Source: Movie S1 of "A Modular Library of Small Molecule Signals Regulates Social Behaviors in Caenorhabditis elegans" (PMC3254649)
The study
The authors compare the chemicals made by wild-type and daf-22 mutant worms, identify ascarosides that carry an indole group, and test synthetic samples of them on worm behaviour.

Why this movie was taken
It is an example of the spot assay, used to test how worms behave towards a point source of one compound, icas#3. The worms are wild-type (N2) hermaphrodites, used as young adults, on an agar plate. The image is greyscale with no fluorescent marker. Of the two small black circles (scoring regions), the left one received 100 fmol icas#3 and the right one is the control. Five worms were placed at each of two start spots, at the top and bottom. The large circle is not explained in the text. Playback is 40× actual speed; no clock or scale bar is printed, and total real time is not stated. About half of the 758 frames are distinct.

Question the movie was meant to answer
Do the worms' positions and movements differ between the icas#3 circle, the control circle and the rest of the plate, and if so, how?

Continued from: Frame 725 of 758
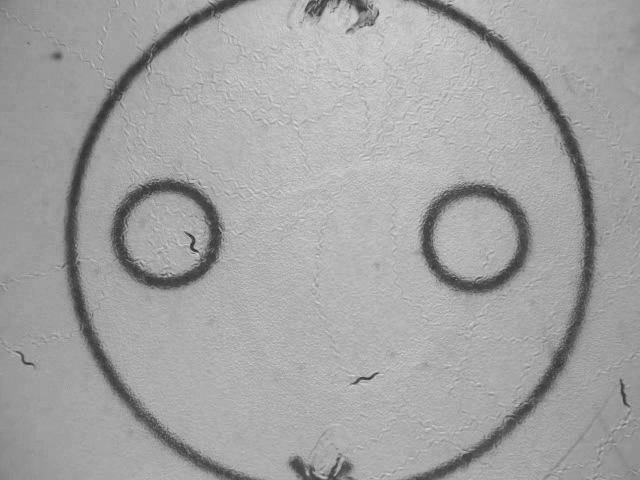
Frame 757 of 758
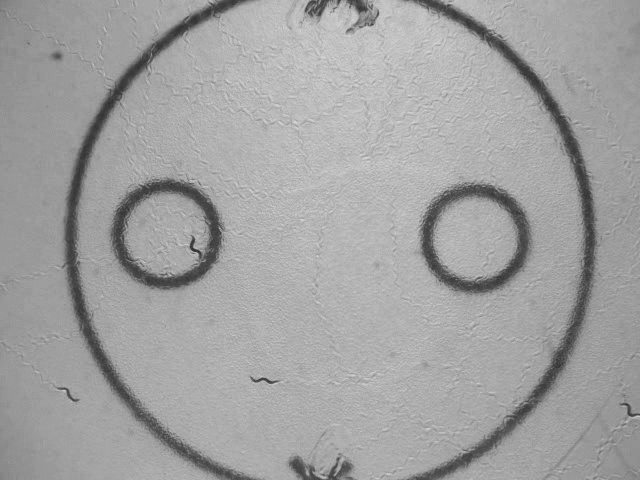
The worm at icas#3 ends the movie still confined by its own back-and-forth crawling. It backs to the lower ink, moves forward by about a quarter of a body length, hovers there, then backs down again, ending only about that far from where it began. Its motor circuit is probably still alternating between weak forward and backward drive. Beyond the lower start, a worm moves little at first, then covers about three and a half body lengths with one brief pause, heading well below the source without clear steering. The outsider beyond the icas#3 side advances about two, then stalls with a slight retreat, so such pauses also occur elsewhere.

Over the notes, three worms reached icas#3: one clipped it and left, one stayed long before leaving, and one hesitated, left, circled back and then stayed to the end. A worm's body was centred inside the icas#3 ink in about two thirds of the movie, and never inside the control circle. This fits attraction plus retention by ascaroside sensing, but the few animals and single plate cannot exclude chance, a place bias or individual state.

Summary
*C. elegans* crawls by passing alternating dorsal and ventral muscle bends along its body; head sensory neurons detect ascarosides in other studies and can alter speed, reversals and turns. Attraction of hermaphrodites to indole ascarosides is reported to need ASK sensory neurons and AIA interneurons (PMC6719183). Here, worms roamed mostly in long forward runs, and three reached the icas#3 circle. The first entered at about frame 115, lost directional persistence by frame 191 through repeated reversals and sharp head turns, turned back near the lower edge (173–321), and left at about frame 345. A second only clipped the margin (231–243) and kept running. A third entered by frame 295, backed up across the ink, re-entered and left by frame 335, then circled back to the ink by frame 437. It reached the centre at about frame 490 and stayed through frame 757, alternating weak forward and backward crawling with little net travel. Elsewhere, worms also paused and reversed, but most moved on. Real times are unknown because no clock is shown.

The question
Partly. A worm was centred inside icas#3 in about two thirds of the movie, and two stayed for long periods with slow, frequently redirected crawling (about 115–345 and 467–757). No worm was seen entering the control circle, although faint grooves inside it at frame 1 suggest an earlier visit; one worm reached its rim and veered away (455–521). On the rest of the plate, forward runs predominated, as in the run below the source before frame 757. These differences fit attraction plus retention. However, pauses and reversals of half a body length or more occurred everywhere (175–179, 249–251, 685–693), and one outsider stayed slow far from the source (455–725), so slowness or reversal alone is not specific. Two companion recordings from the same study, one with icas#3 on the opposite side, also show a worm staying long in the icas#3 circle, which makes a simple side bias less likely. Few animals and repeat visits still leave chance and individual state possible.

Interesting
1. Retention was reversible: the first worm resumed a long forward run after its stay (345–405). Sensory adaptation, icas#3 spreading or a spontaneous state switch could explain this. The exit is clear, its cause unknown. Presenting fresh worms to aged spots, and pre-exposed worms to fresh spots, while imaging sensory calcium, could separate these.

2. The two residents turned back at the inner rim with opposite ends. The first met the lower ink head first and reversed (173–321), so a falling ascaroside level or ink could be the trigger. The second, after its head swing at about frame 557, mostly brought its tail to the lower ink (583–757), so a falling level sensed by the head would not explain those turnarounds. I am fairly sure of the head assignment because it can be followed from each entry, less so of the cue. Ink-free plates and higher-resolution head–tail tracking at several doses would test this.

3. The third worm's return curved gradually toward icas#3 without a visible reversal (403–433). This could be steering by biased neck bending, but the worm had circled in the same direction at similar tightness ever since leaving (345–403), and also on an earlier loop (127–239). A constant turning bias is therefore at least as likely, and confidence in steering is low. Measuring curvature against a defined gradient, in wild-type and sensory-defective worms, and comparing each worm's turning far from any source, would help.

